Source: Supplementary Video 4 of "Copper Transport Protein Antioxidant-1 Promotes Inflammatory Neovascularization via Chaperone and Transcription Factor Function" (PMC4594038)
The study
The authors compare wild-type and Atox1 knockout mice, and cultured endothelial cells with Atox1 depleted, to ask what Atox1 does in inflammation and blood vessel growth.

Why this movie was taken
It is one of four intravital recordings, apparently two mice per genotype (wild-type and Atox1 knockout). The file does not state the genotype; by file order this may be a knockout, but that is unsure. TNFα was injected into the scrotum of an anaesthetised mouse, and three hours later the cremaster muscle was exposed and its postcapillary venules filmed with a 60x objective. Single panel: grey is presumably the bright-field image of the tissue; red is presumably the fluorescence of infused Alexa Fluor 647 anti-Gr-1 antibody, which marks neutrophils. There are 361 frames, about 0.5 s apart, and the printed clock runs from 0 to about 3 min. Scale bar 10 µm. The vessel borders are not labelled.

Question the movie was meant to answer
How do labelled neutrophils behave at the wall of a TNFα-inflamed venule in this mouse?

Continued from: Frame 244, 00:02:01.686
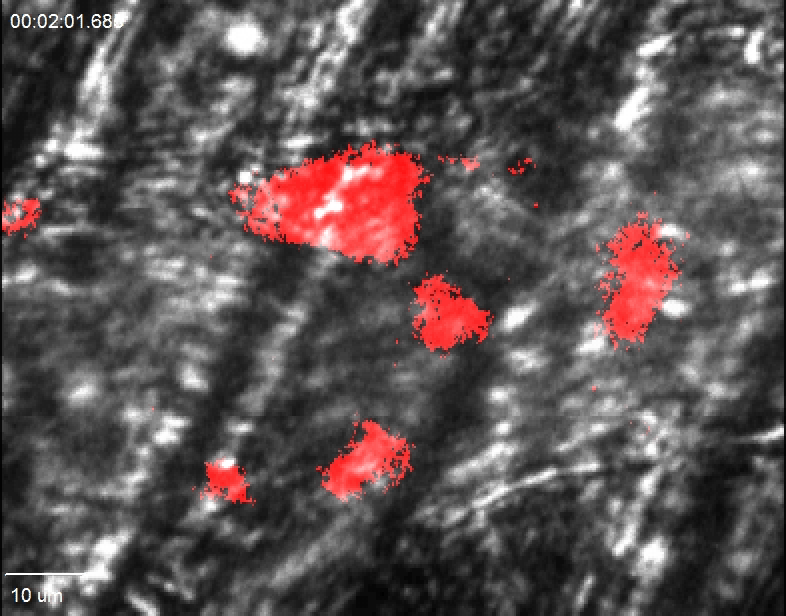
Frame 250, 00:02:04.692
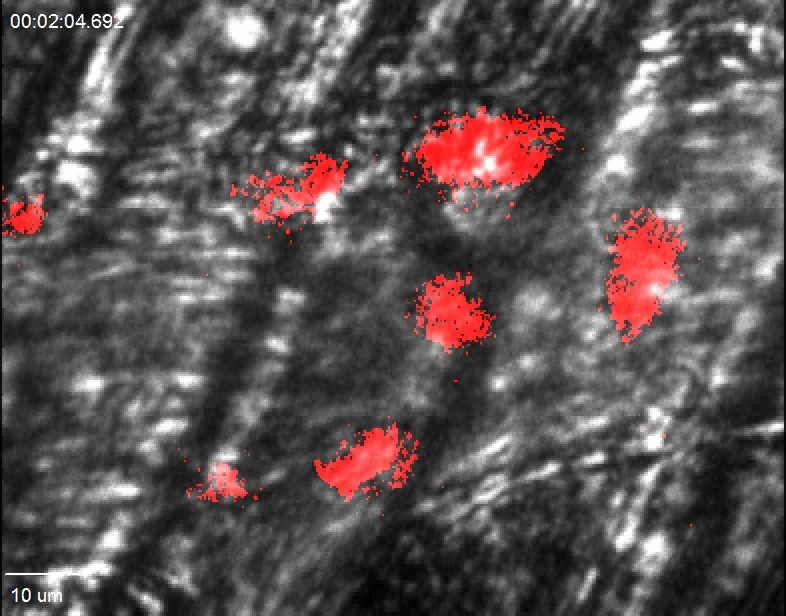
One neutrophil breaks its hold: the front part of the upstream wedge separates and jumps ahead, the second abrupt slip on this wall. From 2:02 it pushes out a narrow projection on the side away from the surviving lobe cell, while thin signal bridges it to that cell. By 2:04 a waist divides its rounded body from the rear. In the next half second the body moves about 9 µm obliquely forward, along that projection, leaving its old site empty while the tissue hardly shifts. About 17 µm/s is too fast for crawling; its rear integrin bonds probably failed under flow or tension, allowing a brief roll or recoil toward attachments in front. The jump runs roughly along the venule in the same sense as the earlier slip, so this is probably the downstream direction.

A ragged piece about 13 µm long stays behind, at the place of the neighbour that the crawler had met and overlapped. Its size and position favour that second neutrophil, although a torn uropod remains possible.

The surviving lobe cell, the joined cell and the lower-row pair hold within about 1 µm, so this release was local rather than a general loss of adhesion.

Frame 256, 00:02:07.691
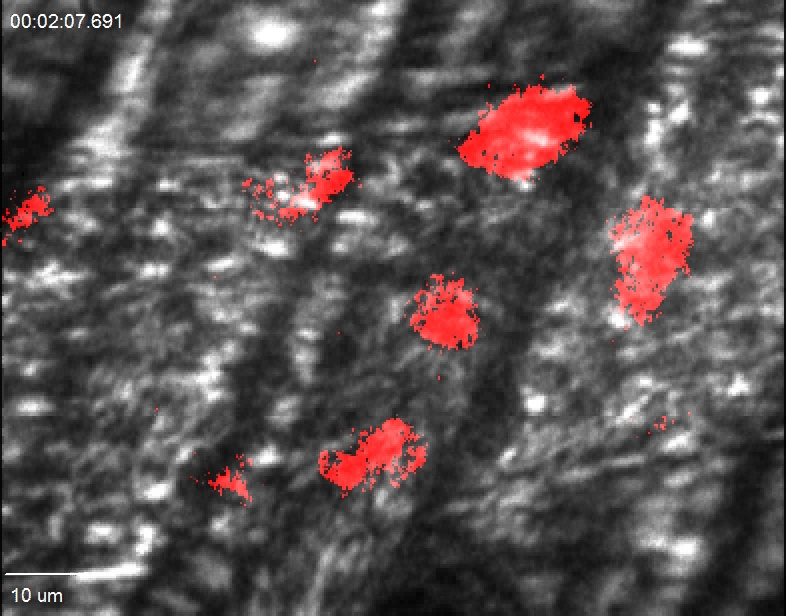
The released neutrophil catches itself again: its jump was a brief slip, not a departure into the flow. In the first half second its rear draws up by about 4 µm while its front gains only 1–2 µm, so the ragged body compacts from about 19 to 16 µm. Over the next 2.5 s it advances only another 1–2 µm, partly with tissue drift. It has probably re-formed integrin bonds and pulled in its trailing edge. Its smooth outline, now broad ahead and tapered behind, suits a cell that is attached and polarised again, though its stronger Gr-1 signal may just reflect better focus.

The ragged piece left behind neither follows nor shrinks steadily, keeping its denser forward end. That fits the neighbouring neutrophil better than a torn tail.

The surviving lobe cell, the joined cell and the lower-row pair stay within about 1–2 µm, much of it shared drift, so their grip was not disturbed. The tissue jerks by about 3 µm in the last frame, making small shape changes there unreliable.

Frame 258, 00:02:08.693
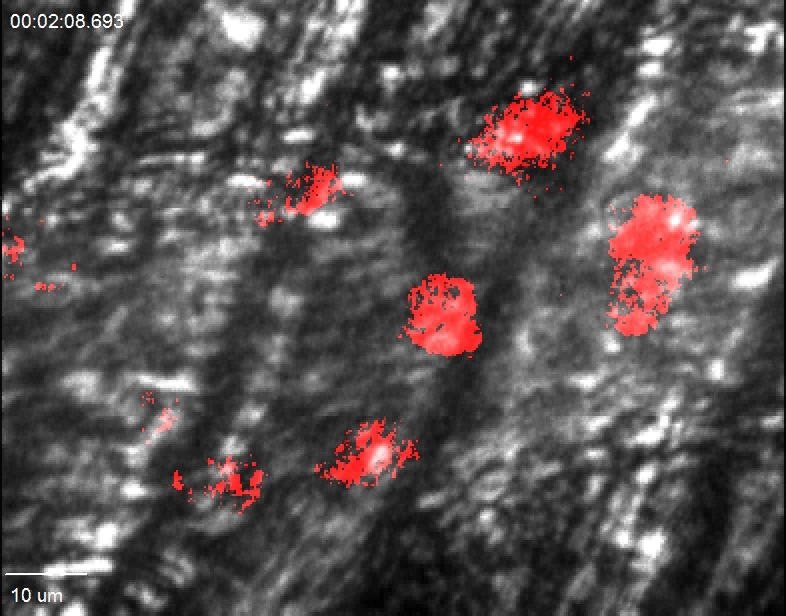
The neutrophils stay put over this second, including the one that slipped. Its centre moves less than about 1 µm, so the new hold has now lasted about 4 s, consistent with integrin bonds that bear the flow. Its outline becomes ragged and speckled without shifting, which supports focus as the reason it looked so strong earlier.

The tissue texture changes markedly, and the Gr-1 signals respond unequally. The slipped cell, the ragged piece and the forward lower-row cell thin, while the surviving lobe cell, the lower-row follower and the lower end of the joined cell fill in. The cells therefore probably sit at different depths, as around a curved wall. The joined cell's apparent 1–2 µm lengthening need not be protrusion, and its dense upper part and patchy lower part keep two overlapping neutrophils possible.

At the upstream edge, one weak cell breaks into specks and faint signal appears elsewhere, but neither change can be read as movement.

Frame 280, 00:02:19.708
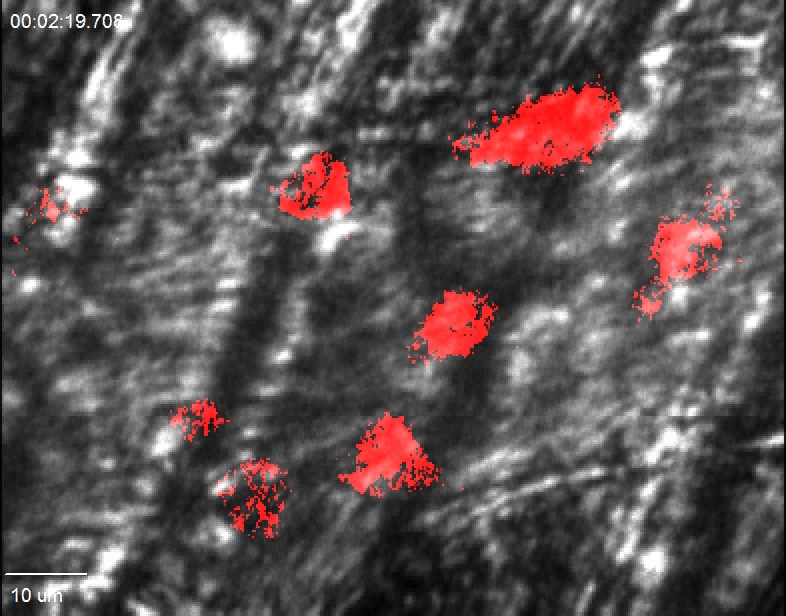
The neutrophils keep their grip, and the joined cell now behaves more like one polarised neutrophil. After 2:14 a narrow projection extends about 2–4 µm forward, away from the patchy rear, as the body slims. This suits renewed actin-driven protrusion with a uropod still partly anchored, although two overlapping cells are not excluded.

The slipped cell's hold has lasted about 15 s. It ends about 20 µm long, broad in front and tapering behind, but its front gains only about 1 µm between the similarly focused views at 2:14 and 2:19, and its taper lengthens backward by a similar amount. Focus therefore exaggerates its stretching, and real crawling is slow.

The piece left behind at the slip fades and returns in place, ending as a compact body about 10 µm across, as a separate neutrophil would and a torn tail would not.

Several cells fade and recover together as the tissue shifts, perhaps with breathing. The surviving lobe cell stays within about 2 µm, while a weak upstream neutrophil probably creeps forward 4 µm.

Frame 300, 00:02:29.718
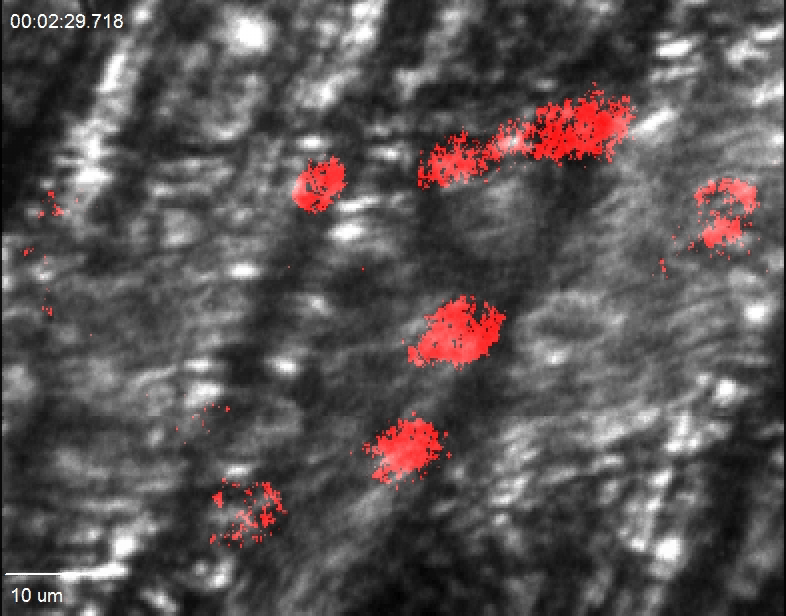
The joined cell completes a crawling cycle that began with its projection. Gr-1 signal first fills the narrow front, then the body follows: its centre moves about 6–7 µm in 10 s, against roughly 2 µm of tissue drift. A beaded tail trails it, thins to specks and lags several micrometres behind, as a uropod being pulled out and released would. One polarised neutrophil is now likelier than two overlapping ones.

The slipped cell lengthens the other way. Its front barely gains on the drift, yet its rear extends steadily backward by about 4–5 µm, reaching 26 µm overall, and swells into a lobe joined by a thin waist. An anchored tail would stay put, so this is probably a second neutrophil emerging and crawling back, or the same cell protruding rearward. A gradual rise into focus could contribute.

The piece left behind compacts in place, while the surviving lobe cell and lower-row cells hold within about 2 µm. Weak upstream signals fade in place, so their loss does not show detachment.

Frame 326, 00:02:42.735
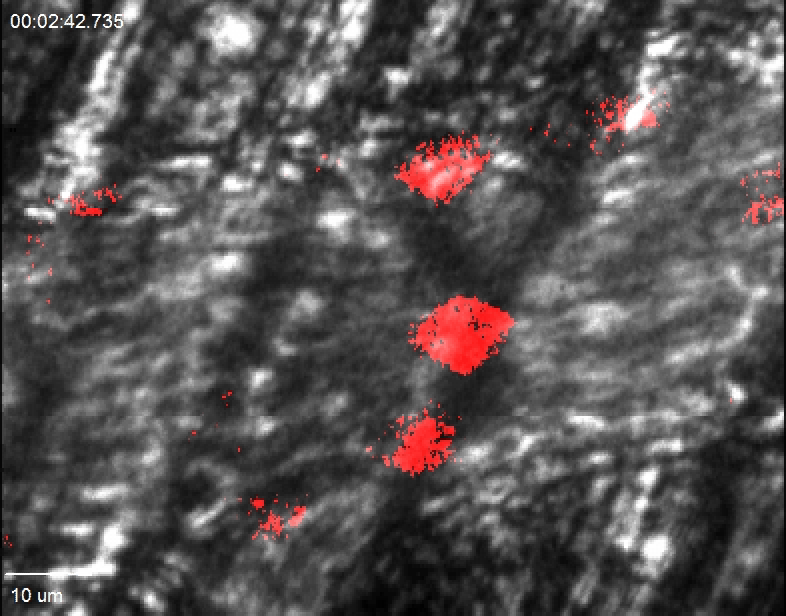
The joined rear lobe now proves to be a second neutrophil, and it is crawling the opposite way to the slipped cell. From 2:29 the strand between them thins, parts by about 2:34, and the gap widens to roughly 12 µm. The slipped cell's front advances about 4 µm, while the rear lobe's far edge creeps 2–3 µm backward, about 0.2 µm/s, against muscle that drifts about 1 µm or less, and fills into a compact body. A retracting tail would have followed the front, so separation by opposed crawling fits better. The slipped cell's thinning exaggerates the gap, probably through depth.

The cell that finished its crawling cycle keeps going, moving about 5–6 µm forward until it starts to leave the field, around 0.4 µm/s. This suits continued actin-driven crawling.

The piece left behind shrinks steadily in place, from about 6 µm to specks by 2:40, without travelling away. Focus or descent through the wall could explain that; release into flow is less likely. The surviving lobe cell broadens slightly but holds, and the lower-row cells creep 2–3 µm, the follower fading as it goes.

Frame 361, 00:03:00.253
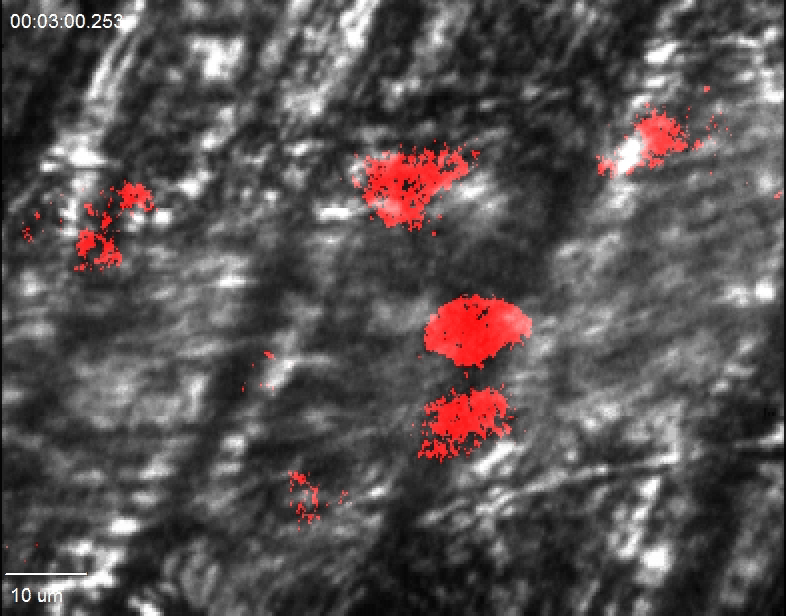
The neutrophils end the recording still gripping the wall and crawling in more than one direction. The compact second neutrophil behind the slipped cell creeps steadily backward, its leading edge gaining about 5 µm at 0.3 µm/s; nearby muscle barely shifts until the end. Blood is still streaming, as the texture between the muscle borders keeps rearranging while the muscle holds. Flow direction cannot be read directly at this frame rate, but both abrupt slips went the other way, so this cell is probably moving against the flow. Passive rolling would not readily produce that, so it supports actin-driven, integrin-based crawling. In IL-1β-treated venules, crawling was mostly with or across the flow (PMC4007766), which makes a retreat against it the less usual choice.

The forward lower-row cell spreads into a patchy strip, its front gaining about 7 µm and its rear about 4 µm, until it lies only 2–3 µm from the surviving lobe cell. That cell becomes a smooth oval and creeps about 2 µm. The slipped cell regains signal near its place, so its thinning was not detachment. Another neutrophil appears gradually upstream, arriving or rising into focus.

Over three minutes, near-arrest and slow crawling dominate, with two brief slips. Without a confirmed genotype, this cannot by itself reveal Atox1's role.

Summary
In a TNFα-inflamed venule, endothelial cells are known to display selectins and ICAM-1, so neutrophils can roll, arrest through β2 integrins and crawl. Here, three hours into the response, blood streams through a venule about 45 µm wide, seen as texture that rearranges every half second between steady muscle borders. Gr-1-positive cells mostly stayed almost arrested or crept at about 0.2–0.6 µm/s, probably gripping the wall through integrins. Two cells let go briefly. From 1:02 to 1:03 one moved nearly 20 µm in about 1.5 s and stopped against the oval cell. At about 2:04 another slipped about 9 µm in half a second, then re-anchored. That second cell had crawled in from the upstream edge at about 0.5 µm/s, met a nearly stationary neighbour at 1:26, and probably passed over or beside it before slipping. From 2:19 a polarised cell crawled onward and began leaving the field by 2:42, while another crept the opposite way from about 2:14 until 3:00. Many cells faded and returned in place (0:45 to 0:47, for example), so those losses are optical, not detachment.

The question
The movie answers it well for behaviour, not for genotype. Labelled neutrophils in this mouse mainly adhere and crawl slowly; sustained rolling and clear release into flow were not seen. At the same frame rate, Supplementary Video 1 of the paper shows round cells rolling steadily at about 5 µm/s, so slow rolling would have been visible here; only fast rollers could be missed. The best evidence is the steady advance of the upstream cell from 0:47 to 1:55, the slips and recaptures at 1:02 and 2:04, and the opposed crawling from 2:29 to 3:00. The pace is close to or somewhat above the 10 µm/min (0.17 µm/s) reported for luminal crawling in IL-1β-treated cremaster venules (PMC4007766). Integrins were not imaged, the wall is unlabelled and focus shifts, so which side of the endothelium each cell lies on, and any crossing, is unresolved. Because genotypes are not stated, Atox1's effect is not shown. In skin wounds, its loss lowered VCAM-1 and NF-κB activity (PMC5036036), which would predict weaker adhesion than most of these cells show, but one venule cannot test that.

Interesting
First, both slips involved cells in contact: one ended against another neutrophil, and one began as a cell cleared its neighbour, which stayed behind. Contact may lift a crawler into faster flow or put tension on weak rear bonds, and may also help catch it. I am sure of the slips, unsure of the cause. Faster imaging with labelled Mac-1 and LFA-1, with blocking of each, could test it.

Second, one neutrophil crawled opposite to its neighbours and to both slips, so probably against flow. Local ICAM-1 or chemokine patterns, or flow sensing, might set direction individually. I am fairly sure of the reversal, less so of flow direction. Flow tracers and endothelial ICAM-1 labelling, with Mac-1 blockade, would test this.

Third, some cells faded gradually without travelling away: the cell from the first slip by 1:38, and the neighbour left at the second slip by 2:40. This could be descent through the wall, but confidence is low because focus mimics it. Fast three-dimensional imaging with labelled endothelial junctions and basement membrane would distinguish them.

